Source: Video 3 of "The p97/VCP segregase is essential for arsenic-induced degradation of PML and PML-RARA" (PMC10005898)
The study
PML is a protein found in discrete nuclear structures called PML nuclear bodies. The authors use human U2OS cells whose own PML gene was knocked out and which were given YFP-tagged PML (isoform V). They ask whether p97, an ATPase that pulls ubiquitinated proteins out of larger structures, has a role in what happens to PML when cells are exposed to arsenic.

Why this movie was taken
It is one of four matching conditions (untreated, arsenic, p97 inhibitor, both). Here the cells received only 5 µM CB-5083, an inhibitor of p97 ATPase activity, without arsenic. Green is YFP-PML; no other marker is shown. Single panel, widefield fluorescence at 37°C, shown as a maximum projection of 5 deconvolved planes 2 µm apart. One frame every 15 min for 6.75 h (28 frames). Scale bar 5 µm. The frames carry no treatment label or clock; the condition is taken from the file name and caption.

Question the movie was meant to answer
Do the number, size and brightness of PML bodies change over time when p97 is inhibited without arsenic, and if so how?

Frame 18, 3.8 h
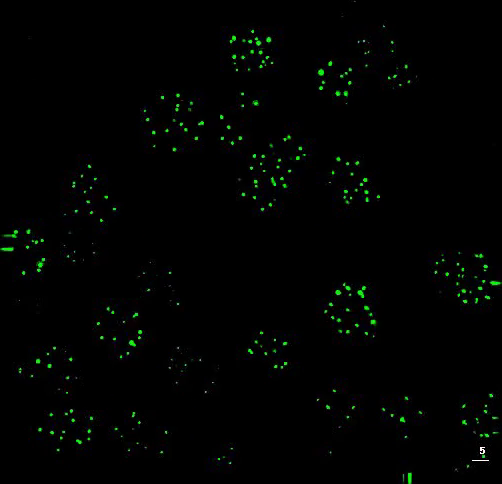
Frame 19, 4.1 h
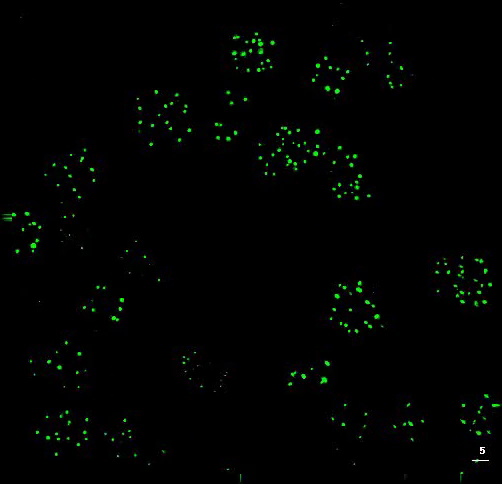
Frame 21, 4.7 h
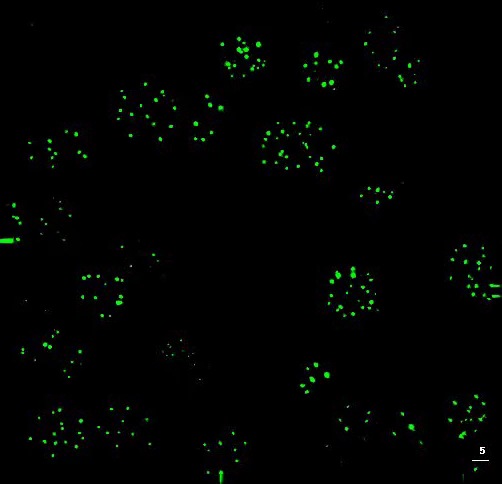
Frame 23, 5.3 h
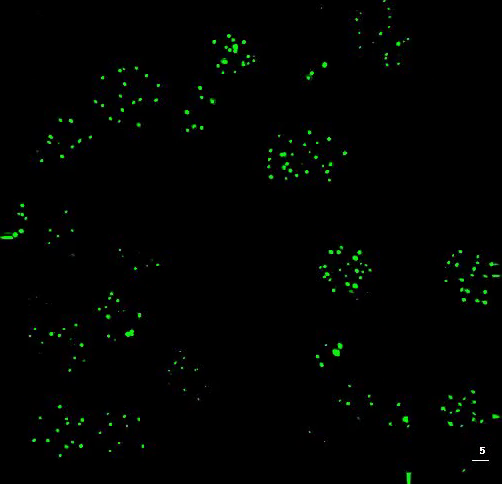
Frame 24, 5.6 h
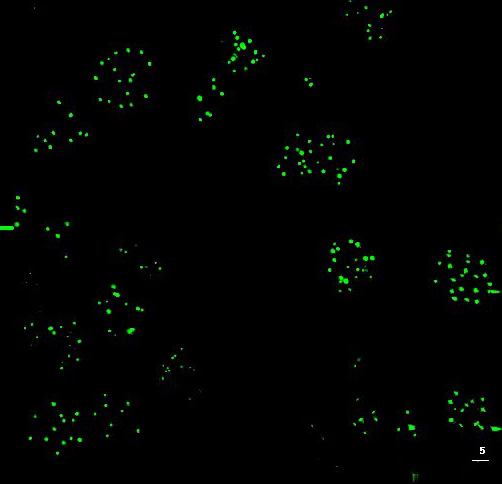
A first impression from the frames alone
PML gathers into fewer, larger bodies more than an hour before the same cell loses its signal. Frames and notes: about eleven bodies become six between consecutive frames at 3.8-4.1 h, without a fall in summed signal. The large bodies persist through about 5.3 h, then only two faint specks remain at 5.6 h. Coarsening therefore precedes disappearance by about five frames. Established: PML aggregates around mitosis. Inference: the lag could mark a prolonged late-G2 or prophase-like state, or a stress response in which PML contacts or chromatin tethering change before the cell rounds. If the order is general, PML coarsening would be an early warning of cell fate under p97 inhibition.

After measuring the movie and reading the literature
PML clumping before one cell goes out of focus
In one cell treated with a p97 inhibitor, about ten PML dots became six larger ones 1.25 hours before the cell seemed to vanish, but four other vanishing cells gave no such clear warning, and a less clipped picture of the same field suggests that such cells leave focus rather than lose their PML.

First, what failed. Coarsening as a warning of loss holds clearly in 1 of 5 vanishing nuclei, so it is not general. My own first alternative, that the nucleus contracts in the very frame in which it coarsens, also failed: the smaller area at frame 19 is what six bodies instead of ten would give by chance, and their mean spacing did not shrink. Brightfield, DNA and full depth, needed to decide between death, rounding and mitosis, are not in the file.

The coarsening itself is real. Ten bodies become six between frames 18 and 19, at all four thresholds the count falls by a third or more, and summed signal does not fall. The group also moves 13.6 um in that interval. Tighter packing is suggested from frame 20. Visible signal drops by 95% between frames 23 and 24, 1.25 h after the coarsening, while the whole field stays steady.

The disappearance is less real than it looks. Compact specks carrying about a quarter of the signal return at frames 25-26. Source Data F3 shows this movie's final field with visible background. Diffuse haze lies where nucleus B was last seen, around the remains of C and G, and, less certainly, near the focal cell's last position. I saw no such broad haze in the same field at the start and little in the untreated field. The simplest reading is that cells round up or lift out of the imaged depth and the movie's black floor hides them. This is by eye, in single stills.

The other losses differ. B and H collapse within a few frames, G vanishes first and comes back as one clump, and C coarsens only mildly. Nucleus I coarsens at frame 20, contracts with constant signal and is still there at frame 28. No comparable loss was confirmed in V1 or V5; V4 has one.

Fewer, larger bodies under CB-5083 are already plotted in Fig. 3B, and PML aggregation around mitosis is known in U2OS cells (PMC6721746). Mitosis remains a serious rival. What is left is one cell's sequence. The practical point is that the authors report no adverse effects within 8 h and took brightfield at each time point; those images could show whether contracting or detaching cells contribute to the measured size increase.

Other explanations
(1) Mitotic entry or prolonged mitosis, about 20%. For: PML bodies become fewer, larger and more mobile around G2/M in U2OS (PMC6721746); the same-frame jump, unchanged spread and contraction one frame later all fit, and rounding would defocus the cell. Against: no daughters seen; no DNA marker; no control mitosis identified for comparison.
(2) Slow drug coarsening, then unrelated detachment, about 15%. For: Fig. 3B trend; 4 of 5 losses lack the clear lead. Against: the focal step is abrupt and coincides with a jump.
(3) Projection overlap or nucleus swap, about 5%. The change lasts 5 frames and no other source nucleus is visible, but no z-stack is available.
(4) PML coarsening as a general early warning, below 5%. For: 1 of 5 losses. Against: 4 of 5. B falls from 10 bodies at frame 20 to 1 at 22; H goes 8 (25), 5 (26-27), 1 (28); G has 9-11 bodies until 25, is lost, then returns with 80% in one clump, the reverse order; C is mild and ambiguous (12-13 bodies early, 9-11 in frames 16-22, then 2). I coarsens at 20 and remains in view at 28.

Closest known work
PMC10005898 (source, opened): mean enlargement and fewer bodies under the same drug; no single-cell sequence found. PMC6721746 (opened at passages): reviews, citing Dellaire and Chen, PML aggregation into fewer, larger bodies and raised motility around mitosis in U2OS; same coarsening, without p97 inhibition or disappearance. What is left as new is one cell's sequence (1 of 5 losses). PMC13649554, PMC8613291 and PMC8170441 were seen only as search openings and carry no weight here.

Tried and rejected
My earlier claim that coarsening and contraction coincide was tested against body-number nulls and withdrawn for frame 19. The automatic loss detector gave 12 candidates in V3, 1 in V1, 5 in V4, 4 in V5, with edge and cluster-splitting false hits, and missed G; no rate is taken from it. Nearest-cluster displacement (median 3.2, 90th percentile 21.9 um) is contaminated, so by that distribution the focal jump is not an outlier; only the comparison with its own history supports it. The automatic tracker lost the focal cell at 19 and hand windows were used. No mitosis template found in V1 or V5. The five losses were picked by eye and are not an exhaustive census.

